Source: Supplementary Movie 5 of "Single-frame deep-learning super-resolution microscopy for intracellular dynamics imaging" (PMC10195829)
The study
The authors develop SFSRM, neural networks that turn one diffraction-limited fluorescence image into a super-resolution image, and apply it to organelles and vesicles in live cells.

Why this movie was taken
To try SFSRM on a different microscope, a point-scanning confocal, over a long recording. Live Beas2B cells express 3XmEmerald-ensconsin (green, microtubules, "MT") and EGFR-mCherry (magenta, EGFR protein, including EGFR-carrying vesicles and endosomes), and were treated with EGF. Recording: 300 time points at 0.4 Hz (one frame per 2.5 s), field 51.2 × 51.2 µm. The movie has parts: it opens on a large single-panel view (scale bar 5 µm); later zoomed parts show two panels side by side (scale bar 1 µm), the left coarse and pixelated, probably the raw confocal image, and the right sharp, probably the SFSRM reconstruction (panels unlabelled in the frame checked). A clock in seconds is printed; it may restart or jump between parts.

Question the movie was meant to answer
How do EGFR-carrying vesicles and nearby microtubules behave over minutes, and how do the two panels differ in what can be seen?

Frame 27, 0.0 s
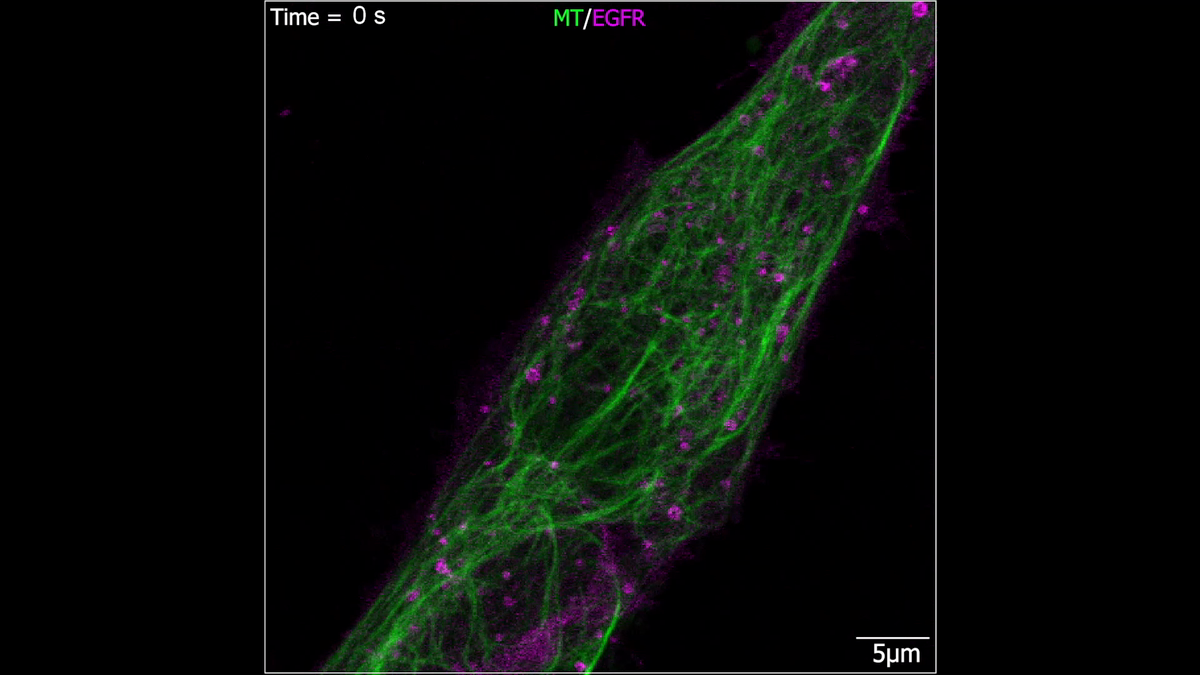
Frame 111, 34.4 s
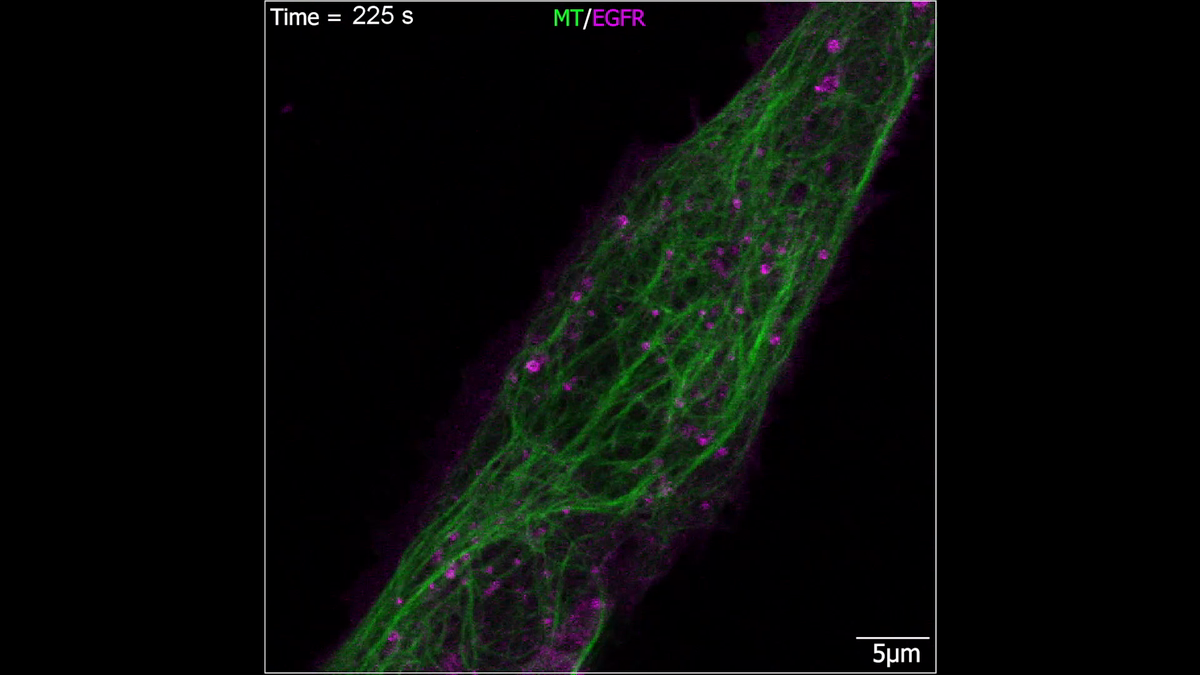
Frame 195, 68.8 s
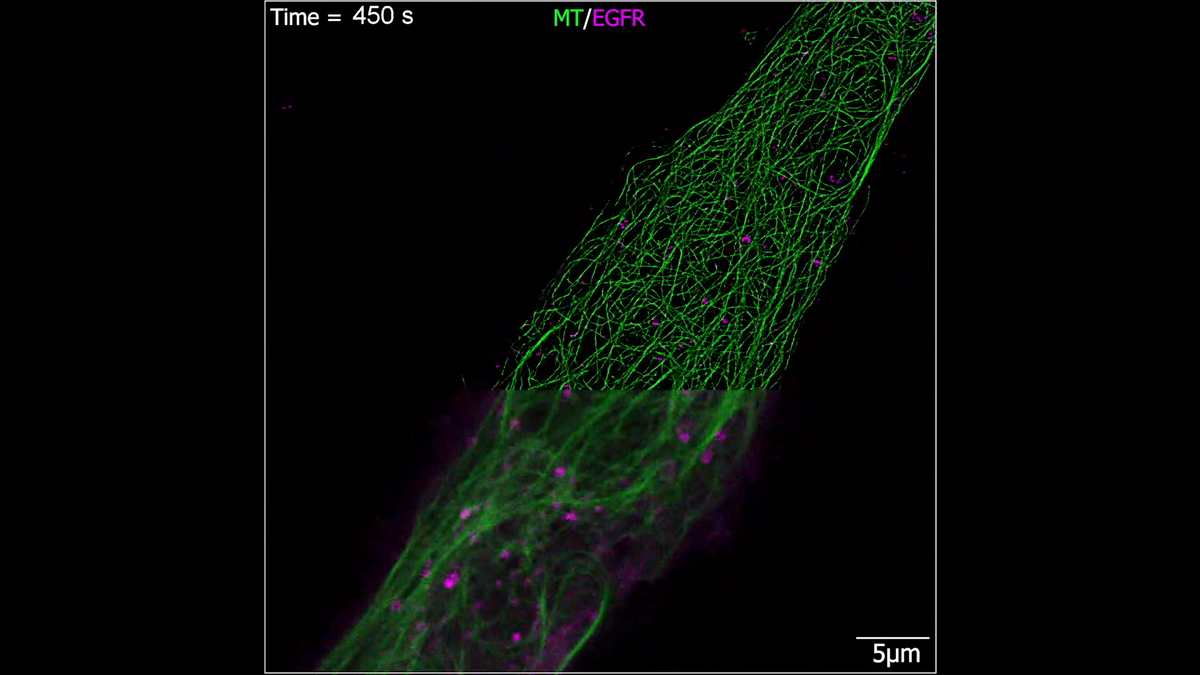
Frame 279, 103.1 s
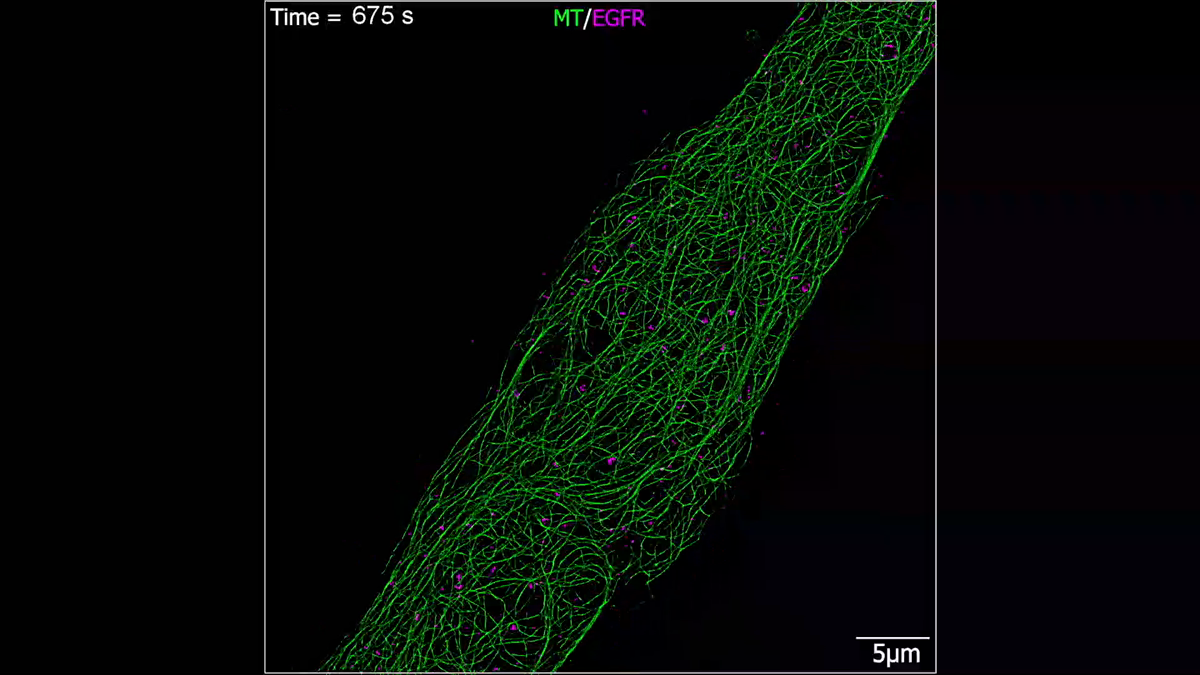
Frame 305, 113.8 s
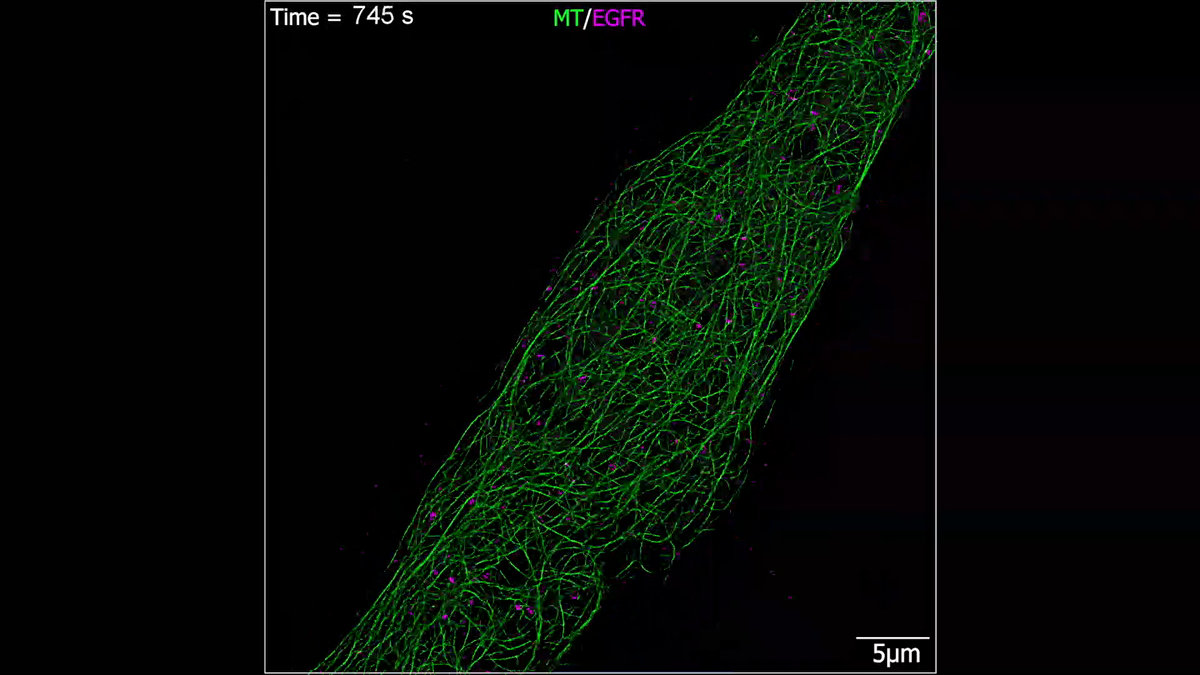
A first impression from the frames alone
Several EGFR bodies gather at a bend in the margin bundle, and one bright mobile endosome follows. Seen: about half a dozen separate bodies crowd near the curved bundle at about 155 s; by 205 s one compact bright body dominates there, with a fainter companion. That body is later the shuttling example. Inference: a bend may act as a collection point where runs end and bodies merge, and the merged body may become more mobile by pooling motors. Departure of members or depth change is possible. The authors' fusion example shows only two partners; this could be a multi-partner event.

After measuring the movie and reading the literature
EGFR endosomes crowd and probably merge near microtubules
At one site in one cell, three or four EGFR-carrying endosomes crowd beside a curved microtubule bundle and within about half a minute one body twice as bright as any of them takes their place, most likely by ordinary endosome fusion, although an arrival from out of focus cannot be excluded.

Tests that could not be run come first. Original 2.5 s tracks, depth stacks and other cells with the same labels are not available, so fusion, the number of partners and the role of the bend stay unproven. All counts are one event in one cell.

After EGF treatment this cell holds many EGFR endosomes. At its left edge a curved microtubule bundle borders a sparse pocket. The reader's picture is real: at about 150-170 s three or four bodies sit inside the bend and two or three outside; by 204 s one compact bright body dominates, with a faint companion.

The brightest body in the pocket goes from 108±12 to 210±16 and stays near 195 later, while the cell median stays at 49-50. None of 34 equal boxes elsewhere shows such a lasting doubling. Global signal, sharpness and saturation do not change. The final value is close to the sum of the two best-defined members (108+90, or 74+63 with a narrow aperture). The first reader's refutation, that it equals one starting body, is not met. The authors' own fusion clip roughly conserves signal under a similar measure.

A multi-partner fusion is not established. Signal inside the pocket steps up by 14-50%, depending on threshold, just as the bright bodies appear; a larger box is flat at low thresholds but rises at the highest. Either an outside body crossed the bundle, and a candidate does vanish at the right frame, or material came into focus. A third body seems to survive as the companion, so most of the half dozen did not merge. I favour fusion of at least two members (0.6); focal arrival is the main rival (0.25).

The mobility inference fails as a rule. The product takes larger steps than one earlier member (0.54 against 0.24 µm per 5.4 s), but two other bodies of similar brightness move only 0.15 and a dimmer one 0.53. It shuttles within 1.5 µm. Motors were not measured, and the bend as collector is one site only.

The authors' middle 'trapped' clip begins at 209 s at this spot (r=0.949), just after the change. Text and Fig. 6 give EGFR accumulation, grid trapping and a two-partner fusion, not how this body formed. Fusion gathering EGF cargo into fewer, larger endosomes is established (PMC4384751; PMC7194439). Movies 4 and 6 showed no similar gathering in the frames sampled.

Verdict: one apparently undescribed example of a known process, giving the history of an endosome the authors present only as trapped.

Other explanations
1. A bright endosome enters the single confocal plane while members drift away (about 0.25). For: the inner rise is sudden and threshold-dependent, and the diffuse body over the cluster at 150-166 s looks defocused. Against: the final value matches the sum of two visible members, which disappear as separate bodies.
2. Three-partner event including the compact body outside the bundle (about 0.2, a subset of fusion). For: it measures 76-108 in nearly every frame from 67 to 91, is absent at frame 93, and only dim spots of 34-56 appear near its place in frames 95-105; a body of similar brightness appears inside the bend at frame 93 about 2.8 µm away. Against: that is a 2.8 µm move in 5.4 s, it was never seen crossing, the dim spot that returns could be the same body out of focus, it was also missed at frame 79, and the frame-93 body inside the bend may simply be B.
3. Docked cluster without fusion (about 0.15). For: resolution cannot exclude it. Against: it stays compact while moving for over 100 s and is reconstructed as a ring at the start of the authors' clip, although that reconstruction varies from frame to frame.
4. Gain, bleaching or global focus artefact: rejected.
5. More mobile because merged: came out against as a general rule. Two of the seven other bright bodies are about as bright and move only 0.15 µm per step; one dimmer body matches the merged one at 0.53.
6. The bend as cause: untested.

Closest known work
PMC4384751 (eLife 2015; opened by passage), nearest: EGF cargo accumulates in few large early endosomes by homotypic fusion and fission, and the product of two endosomes should hold the sum of their EGFR. Same principle. Left as new: only one worked example at a bend, with its intensity record.
PMC10195829 (source; opened): same cell and same body after the event, and two-partner fusion in microtubule grids; this gathering is not described.
PMC7194439 (PLoS One 2020; opened by passage): live confocal imaging of EGF/EGFR vesicles contacting and fusing with EEA1 vesicles; different markers, no bundle curvature.
PMC9845747 and PMC4071412 (abstract only): reviews of motor-driven endosome motion and fusion.
Searches for accumulation at microtubule bends and collision hotspots returned nothing on bends; a limited search.

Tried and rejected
Float32 template matching gave correlations above 1 (invalid); redone in float64. LoG spot counts were too noisy to show loss of members. Fitted-Gaussian sums rise from about 313-342 to 429-459, against conservation, but several fits hit the width limit on haze. Control boxes for summed signal gave a very wide null (5-95% 0.33-3.3), so I replaced that with the brightest-body control. The claim of higher mobility from merging was dropped after; the population step medians in a check (0.22-0.23 µm) are biased low by nearest-neighbour linking. Curvature against gathering was not attempted. The reconstruction panel was not used for counting because its EGFR rings vary from frame to frame.

